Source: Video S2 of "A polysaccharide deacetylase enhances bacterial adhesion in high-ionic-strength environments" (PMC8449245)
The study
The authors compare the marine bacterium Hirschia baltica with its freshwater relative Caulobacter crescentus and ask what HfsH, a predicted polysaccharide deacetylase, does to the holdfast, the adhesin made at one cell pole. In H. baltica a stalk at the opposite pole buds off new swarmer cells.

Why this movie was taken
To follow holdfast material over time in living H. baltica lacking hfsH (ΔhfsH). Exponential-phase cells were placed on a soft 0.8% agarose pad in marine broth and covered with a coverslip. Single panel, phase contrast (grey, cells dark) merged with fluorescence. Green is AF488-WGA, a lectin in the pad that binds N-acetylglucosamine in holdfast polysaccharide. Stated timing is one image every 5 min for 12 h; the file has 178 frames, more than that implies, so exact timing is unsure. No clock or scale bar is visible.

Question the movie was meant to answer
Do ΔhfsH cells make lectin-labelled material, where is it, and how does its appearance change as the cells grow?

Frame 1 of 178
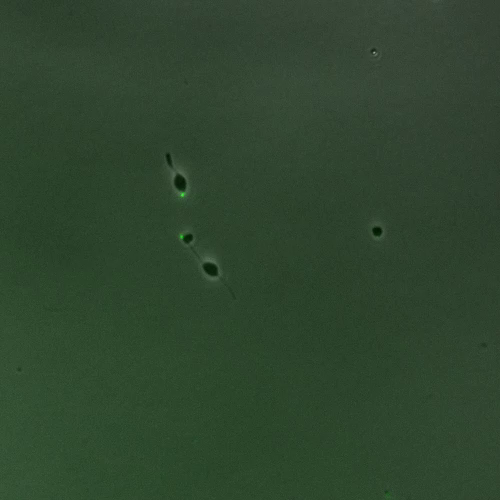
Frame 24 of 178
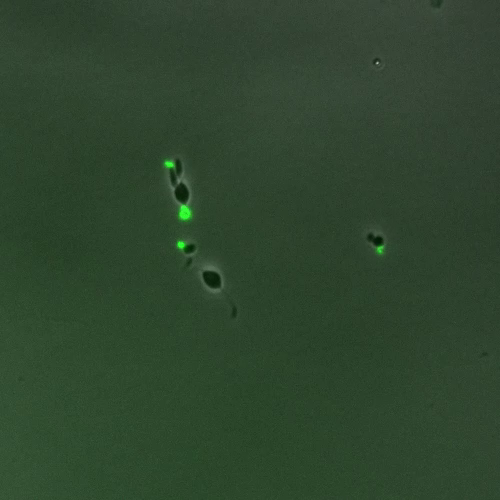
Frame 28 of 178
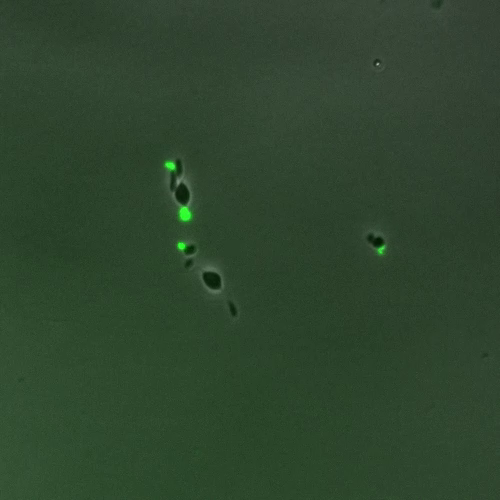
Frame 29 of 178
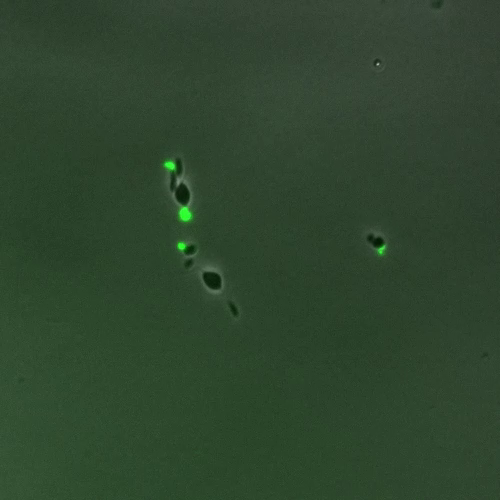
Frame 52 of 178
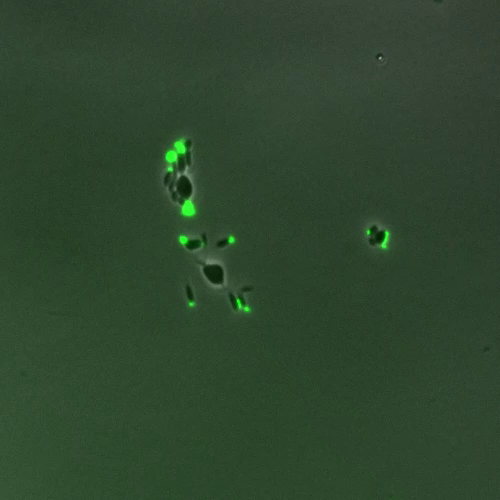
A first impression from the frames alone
Holdfast polymer leaves the pole as a persistent thread that coils into a loop before filling in. Frames: the WGA dot becomes a hook by frame 11, a nearly closed loop with a darker centre by frame 21 and a filled mass by frame 24. A shapeless, freely diffusing polymer should spread evenly instead. A thread that keeps its form for several frames suggests the ΔhfsH polymer is cohesive along its length but does not pack into a cap. Inference: the curl could be buckling of a pushed-out thread against agarose, uneven export across the pole, or a slow turn of the pole. This is more specific than 'diffuse holdfast', because it points to ordered extrusion followed by collapse.

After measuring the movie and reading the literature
One mutant cell pushes out a hooked glue strand
In one of about eleven cell ends followed in a bacterium lacking the HfsH enzyme, glue grew outward as a hooked strand from a cell that stayed still, then stopped lengthening and thickened into a solid mass.

Two things must be said first. The hook was seen at one of eleven poles followed, and the decisive tests (pulse labelling, z-stacks, changes of gel stiffness) cannot be run on this file. The one mechanical test available came out against coiling by buckling.

Hirschia baltica without HfsH still exports holdfast polysaccharide. The paper calls it diffuse on agarose and thread-like on glass. In this movie the upper mother cell first shows a dot or short off-centre bar at the pole, then a J-shaped strand by frames 5-7, a near-closed ring by about frame 21 and a filled mass by frames 23-24.

With drift removed using a neighbouring cell, the strand's far edge moves about 12 pixels outward by frame 14 while its cell stays still. Retreat of the cell therefore cannot have drawn it out, and an 8-9 degree turn of the body cannot have wound it. The hooked far end is carried outward as a thin leg appears near the pole, which fits export at the pole, though where polymer is added is untested.

After frame 14 the tip stops and signal rises another 68%. I first read this as a strand buckling. The numbers do not support that: the path along the strand stays at 17-19 pixels while its area grows by more than half, and the left edge and centroid shift sideways along with the right edge. Thickening plus sway of the whole hook explains filling better. More lectin bound to old polymer cannot be separated from new polymer. 'Coils' is also too strong because the bend exists early, and no lasting closed hole is found. A dome seen edge-on is not excluded, although a free end at frames 9-14 argues against it.

The other ten poles make balls, small foci or, in the right mother, a curved ribbon. On pads the hook is the least convex object measured, but the mutant and wild-type medians are equal (0.96), so no claim is made for the strain. Wild type shows caps on the pad and discs or round patches on glass. A check cut off most of its mother's cap. Mutant cells on glass do carry persistent threads, but those cells shift as the threads lengthen.

The nearest other paper, on Caulobacter, already shows fibres and elastic filaments in holdfast modification mutants under flow or drift. What is left as new is one strand growing from a stationary cell on a pad and then thickening. The source text and Figure 3 do not show it. This is a new case of a known kind.

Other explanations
1. Buckling of a compressed strand against the gel (about 25%). For: tip stalls while signal rises and the right edge moves out. Against: path length flat after f13; the left edge and centroid shift right too.
2. Hollow dome or shell seen edge-on (about 15%). For: single plane, late ring-like view. Against: free end and one-sided leg at f9-14.
3. Pivot or sway of the hook about the pole (contributes to f14-20, probable). For: whole-hook shift of 2-3 px. Winding by in-plane cell rotation is under 5%: the axis turns only 8-9 degrees. Spin about the long axis cannot be seen.
4. Cell retreats and leaves a trail (under 5% here): cell fixed. It fits mmc5, where cells shift as threads lengthen.
5. Lectin uptake, blur and clipping make an existing strand look thicker (possible contributor to the filling). Clipping is low before f22 and grows later. More lectin binding without new polymer cannot be separated from new polymer. Cross-bridging by multivalent WGA is possible (established knowledge); there is no lectin-free control.

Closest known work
PMC8449245 (source, opened): same strain; threads on glass, 'diffuse' material on pads. Not described: a hooked strand on a pad, its advance from a still cell, or its stall and filling.
PMC5362036 (opened; nearest other paper): C. crescentus hfsK mutants under flow leave filamentous trails that stretch, rebound when they rupture and condense; hfsH mutants shed faint fibres, and it cites Wan and colleagues for less cohesive hfsH holdfast forming fibre-like structures under shear. Same: strand-like holdfast in modification mutants. Differs: other species, strands made by flow or cell drift. Left as new: one strand lengthening from a stationary cell on a pad, then thickening.
PMC3689610 (abstract opening only): wild-type C. crescentus holdfast spreads, then thickens, on glass; no thread.
PMC4877109 (abstract opening only): another bacterium extrudes cellulose ribbons; general parallel.
Wan et al. 2013 was not found in the open collection and not read.

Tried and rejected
Drift tracking with the debris speck failed; the middle cell was used instead. A check and the early rows of checks measured the middle cell's dot or cut the hook, and are not used for hook geometry. A second hook was sought in the upper daughters (bar rounding to a ball), right mother (curved ribbon along the cell), lower daughters (balls, brief wisps at f76-88) and mmc5 cells: none repeats the sequence. A mass at a thread bend in mmc5 (f48-76) was rejected as a repeat because a blurred cell lies there. My earlier draft favoured buckling; that was withdrawn because path length stays flat and the whole hook shifts sideways.

